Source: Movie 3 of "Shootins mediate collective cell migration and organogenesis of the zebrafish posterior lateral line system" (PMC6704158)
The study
The authors examine zebrafish members of the shootin family. Mammalian shootin1 was already known from neuronal growth cones, where it links actin filaments to adhesive substrates. They image the zebrafish proteins in cultured cells and make CRISPR mutants to study the posterior lateral line.

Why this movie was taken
Speckle imaging of actin is technically difficult in the living embryo, so cultured XTC fibroblasts (a Xenopus laevis line with large, thin lamellipodia) were used. The cells were transfected with mRFP-actin (red, labels actin) and AcGFP-tagged zebrafish shootin3 (green). Fluorescence microscopy at 28 °C. Three panels side by side show the same field: mRFP-actin (left), AcGFP-shootin3 (middle), merge (right). Images every 5 s; 44 frames in the file. No clock or scale bar is seen in the first and last frames. The cell outline differs between these two frames; the paper does not say whether one cell is shown throughout.

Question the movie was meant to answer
How do speckles of shootin3 behave near the cell edge over time, and how does their behaviour compare with that of actin speckles?

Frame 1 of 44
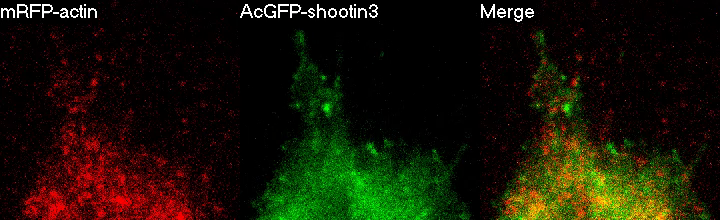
The edge of an XTC fibroblast is a thin sheet packed with actin filaments. In such cells, filaments polymerise against the membrane, are pushed and pulled rearward as retrograde flow, and are disassembled further in. A labelled subunit built into this network shows as a speckle that rides with it, so mRFP-actin speckles report flow. Mammalian shootin1 couples flowing filaments to adhesions, a clutch that turns flow into traction. If zebrafish shootin3 also engages actin, its speckles should travel inward at about actin speed; if it is fixed to adhesions they should stay put, and if it is free in the cytosol it should blur.

At this moment the cell carries a narrow, tapering protrusion on a broad base, with a few fine spikes along the neighbouring margin. AcGFP-shootin3 fills both as a haze, probably a mix of soluble and bound protein, and is concentrated in a few clusters in the protrusion and at the margin. mRFP-actin is strongest in the thicker base and sparse and punctate in the protrusion. The two overlap mostly in the base, where thickness alone could produce overlap, and the brightest shootin3 cluster has no equally bright actin partner. One frame cannot show whether anything flows.

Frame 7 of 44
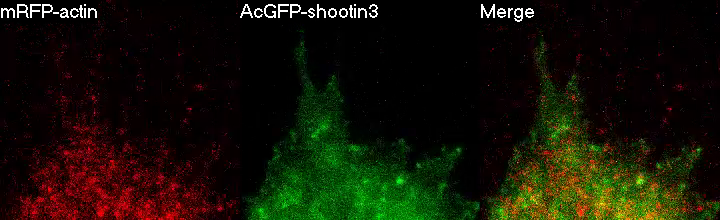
Shootin3 in the protrusion is being carried inward. Over about 30 s its brightest cluster moves steadily toward the cell body, becoming dimmer and more drawn out, while the long spike's tip stays near its original position. Retraction of the whole protrusion therefore does not explain the movement. It is what binding to retrograde-flowing actin, directly or through partners, would produce, and it argues against this cluster being fixed to an adhesion. Its fading could reflect exchange or a loosening aggregate.

The edge is remodelling too: the ragged protrusion settles into a smoother fork with two spikes, and at the neighbouring margin a fine spike gives way to a broader, shootin3-containing wedge. Actin assembly probably drives that growth.

The mRFP-actin network flows the same way. Averaged over the protrusion, the actin pattern shifts inward at about 85% of the shootin3 speed, close enough to suggest a shared network, and in the thicker base actin moves less than half as fast. In the neighbouring sheet the two speeds agree closely. I cannot pair the main cluster with a single actin speckle, so this is matched bulk flow rather than one shared particle.

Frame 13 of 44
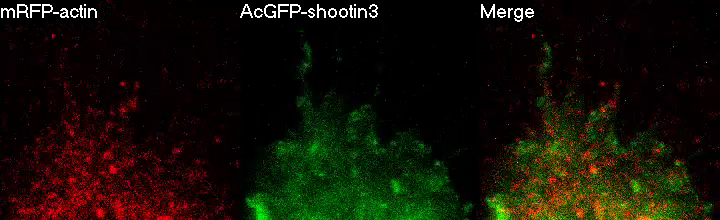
Shootin3 continues to flow inward while the cell builds new edge beside it. The protrusion's main cluster travels steadily toward the cell body for another 25 s (one image in this stretch is a repeat), becoming compact and then dimmer. Next to it, a shootin3-containing lobe grows outward to fill the protrusion's flank, and mRFP-actin puncta now appear in it. Opposite motions so close together are hard to explain by whole-cell drift and fit actin polymerising at the membrane while older network moves rearward.

The fork's second spike collapses and the long one thins along its shaft, so local retraction may contribute to the cluster's movement. The wedge farther along also loses its point as the margin rounds out.

Shootin3 speed is not uniform: a bright cluster deeper in the neighbouring sheet moves inward only about a third as far. The mRFP-actin pattern around it creeps inward at nearly the same slow speed, so slower actin flow away from the tip is enough to explain it. In other spreading fibroblasts adhesions set where fast flow becomes slow [PMC2535565], so adhesions could still act through the network.

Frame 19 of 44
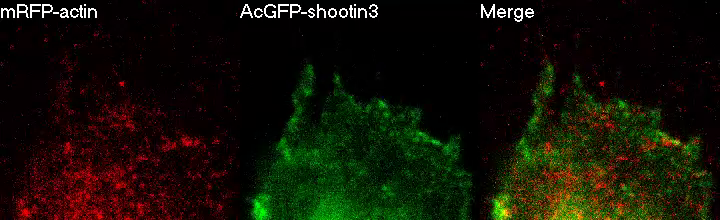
The cell switches this stretch of edge to net protrusion: the lamellipodium fills the bays between its spikes within 10-15 s, overtakes a short spike and keeps advancing along the flank. A fixed mRFP spot outside the cell rules out stage drift. Shootin3 becomes concentrated in a narrow band along the advancing margin, probably by binding newly assembled actin or its regulators, though a ruffling edge would also brighten. The long spike shortens but thickens into a shootin3-rich lobe, with a cleft opening beside it.

In the last 5-10 s, mRFP-actin and shootin3 brighten together at one site on the flank margin. This is their clearest overlap away from the thick base, and could be an actin burst or a fold.

Inward transport is widespread but graded. Behind the advancing front, actin flows two to three times faster than in the deeper sheet or along the opposite flank. The deeper shootin3 cluster keeps creeping inward as it disperses, and two clusters on the opposite flank creep too; the actin around each is also slow. None needs an adhesion to hold it. At the front itself, shootin3 is dominated by the advancing margin, so its flow cannot be compared cleanly there.

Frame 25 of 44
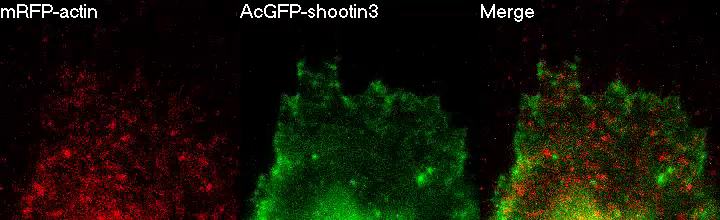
The mRFP-actin network's retrograde flow is now visible in single features. A patch that lay at the flank margin loses its bright shootin3 overlap and moves steadily inward for about 25 s, and a speckle farther along the front moves inward by a similar distance. Meanwhile the sheet fills the cleft, engulfs the long spike and grows beyond the old flank edge. Assembly at the membrane is therefore probably outpacing flow.

Shootin3 follows. Two clusters just behind the front shift inward for about 10 s at roughly actin pace, though the margin there is also indenting. A flank cluster brightens and drifts inward at a similar rate, and a second cluster then forms on its outer side. This supports shootin3 engaging moving actin. The lost overlap suggests exchange or, if that site was a fold, its flattening.

Near the opposite flank, an actin speckle and a neighbouring, separate shootin3 cluster also move inward, both at under half the speed of the flank network. Their similar slow pace means this shootin3 is not anchored; it keeps to the local actin flow. One image here is a repeat (frames 23 and 24), so it adds no time.

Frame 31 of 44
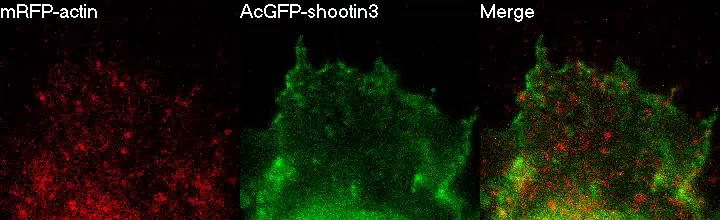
The cell is now spreading at both flanks. On the opposite flank a thin sheet with dim shootin3 and mRFP-actin grows past the old margin within about 20 s, leaving the shootin3-rich patch behind the new edge. That patch broadens where mRFP-actin is also dense and creeps inward with it at less than half the front's actin speed, so it probably marks slow-moving network or thicker cytoplasm. At the front, one spike lengthens as the bay beside it fills.

On the other flank, shootin3 forms a narrow band leading into an extending spike. The edge lower down turns inward, so the band could be an actin bundle, a ruffle or a folding edge. At its base a cluster flares within about 10-15 s, overlaps mRFP-actin, then dims and drifts inward. This suggests joint movement, but a fold would also brighten both labels.

Both members of the older pair nearby travel inward at about the same speed for 20 s. The inner one then fades while the outer one moves into nearly the place it had occupied, which can look like one cluster standing still. Shootin3 is being replaced along a moving path, so turnover as well as transport limits how long a cluster can be followed.

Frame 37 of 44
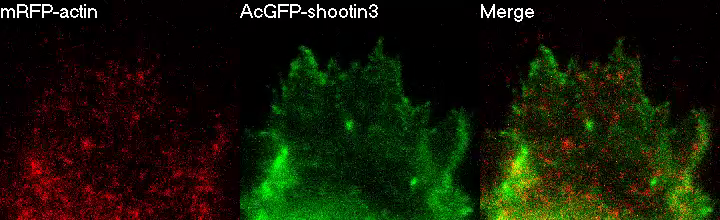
The cell now splits its edge between protrusion and withdrawal. Around the second front spike the sheet rises with the lengthening tip, while the bay beside it sinks and the neighbouring flank margin turns jagged and draws inward. The shootin3 band farther along separates from the main sheet as a curved strip with a blunter tip, and its base cluster spreads into a ring. That suits a folding or ruffling edge better than a growing spike.

A compact shootin3 cluster forms deep in the sheet, far from the margin: a faint spot builds for about 5-10 s, brightens sharply, then begins to edge inward. No equally bright mRFP-actin accompanies it, so it could be local assembly, a vesicle or an aggregate. The surviving flank cluster also creeps inward, at roughly the pace of the actin around it.

The actin network keeps flowing inward here, and shootin3 in the middle of the sheet moves at a similar speed. One bright mRFP spot behind the front does not move, but it sits exactly where the spot outside the cell was before the sheet spread over it, so it is probably stuck to the glass and says nothing about actin flow. On the opposite flank, the shootin3 patch sharpens into a bright oblique band overlapping dense actin, perhaps bundling or a fold.

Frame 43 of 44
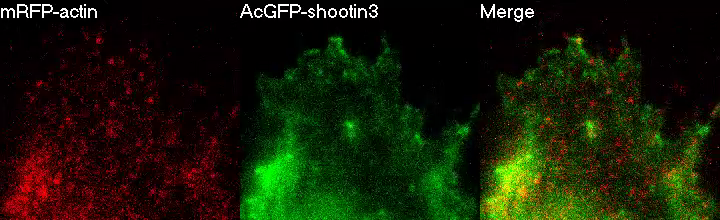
The cell rebuilds its front while shootin3 deeper in the sheet is renewed as it flows. The old corner lobe sinks into a shoulder within about 10 s. A spike then grows from the neighbouring bay and broadens into a lobe, whose tip carries both shootin3 and mRFP-actin at the end, as expected if new actin assembles there.

The deep cluster does not stay put: it drifts inward for about 15 s, at close to the speed of the actin in this part of the sheet, while dimming. As it fades, an mRFP-actin punctum appears on it and outlasts it by moving slowly inward. A new shootin3 cluster then brightens on the outer side, close to where the first one began, and also starts inward. Repeated assembly at one site followed by transport fits this better than one anchored cluster, though a focus change could add to the brightness swings.

On the opposite flank, the narrow shootin3 band widens over 30 s into a wedge overlapping dense actin, and its front end creeps inward with the slow actin there. A fold relaxing or a thickening network would fit. The lower flank cluster fades within 15 s. The curved strip rejoins the sheet and sharpens into a spike, which weakens my folding interpretation.

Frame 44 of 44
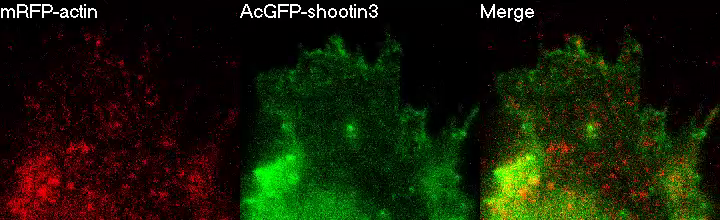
Little changes in these last 5 s: the cell holds its new front while shootin3 regroups locally. The deep cluster becomes more compact and moves slightly farther inward, with mRFP-actin over its centre little changed. A small inward step in a single interval cannot prove transport, but it continues the direction of the previous step and of the actin flow around it, and gives no sign of anchoring.

On the opposite flank, the shootin3 wedge keeps its front edge and resolves into brighter lobes over dense actin, and a small shootin3 spot sharpens just ahead of it. An mRFP-actin patch brightens beside the wedge without matching shootin3, so the two proteins need not concentrate together. The spike on the other flank looks thinner and straighter, as an actin bundle would.

Across the movie, shootin3 near the edge moves inward quickly and deeper shootin3 moves inward slowly, and mRFP-actin shows the same gradient. This supports shootin3 riding on the retrograde actin flow, directly or through partners, although the brightest features of the two proteins often lie apart.

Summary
An XTC fibroblast spreads when actin assembly at the membrane outpaces retrograde flow. A protein bound to that network should drift inward as the edge advances. Three images in the file are repeats (frames 12, 24 and 36), so the movie spans about 200 s. From 0 to 55 s, the main shootin3 cluster in a narrow protrusion moves toward the cell body, while a new lobe grows outward beside it. From about 55 to 110 s, the cell converts the protrusion into a broad lamellipodium: the sheet fills its bays, absorbs the long spike and gains a shootin3-enriched margin. From 110 to 165 s, the cell extends its opposite flank, while other stretches of margin withdraw. From about 160 to 200 s, a deep shootin3 cluster forms, drifts inward and is renewed near its starting site, the front lobes are rebuilt and a shootin3-rich wedge spreads over dense actin on the opposite flank. mRFP-actin flows inward throughout, faster near the front than deeper in, and shootin3 shows the same gradient.

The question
Shootin3 speckles move inward, at about the speed of the actin network around them. Across 52 local comparisons over the movie, shootin3 and actin speeds rise and fall together (correlation 0.79), with a typical shootin3-to-actin ratio near 1.05; the middle half range from 0.83 to 1.36. A fixed mRFP spot shows no movement, so stage drift is not the cause. Of 39 shootin3 speckles followed for at least five images, none is stationary. Clusters that seem still are in slow-flowing actin, creep with it, or fade and are replaced nearby. This differs from talin in the same cell type, about half of whose speckles are stationary [PMC10733299]. It fits shootin3 riding on retrograde-flowing actin, directly or through partners, with little sign here of long-lived anchoring. Brief grips would be missed, and agreement is weakest while the front advances fastest. Matched bulk flow does not show that the same filament carries both labels; kymographs of paired single speckles would test that.

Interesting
1. The deep shootin3 cluster appears over 5-10 s, drifts inward while dimming, gains an mRFP-actin punctum as it fades, and is followed by a new cluster near the original site (frames 33-44). A fixed site may repeatedly seed shootin3, which the flow then carries away. Confidence: high that it moves and is renewed, low on its identity. Test with FRAP, TIRF, and adhesion and membrane markers.

2. Shootin3 becomes concentrated along advancing margins and at lobe tips (frames 19-25, 37 and 43). It may join newly assembled actin or its regulators, though ruffling could mimic this. Confidence: moderate. Test by comparing it with a volume marker and an Arp2/3 or VASP reporter, then inhibiting Arp2/3.

3. Shootin3 and actin share speed but do not always concentrate together: the opposite-flank wedge overlaps dense actin, while an actin patch beside it lacks matching shootin3 (frame 44). Shootin3 may prefer certain actin architectures, but thickness and sparse labelling are alternatives. Confidence: low to moderate. Test with ratio imaging, correlative electron microscopy and actin-binding mutants.

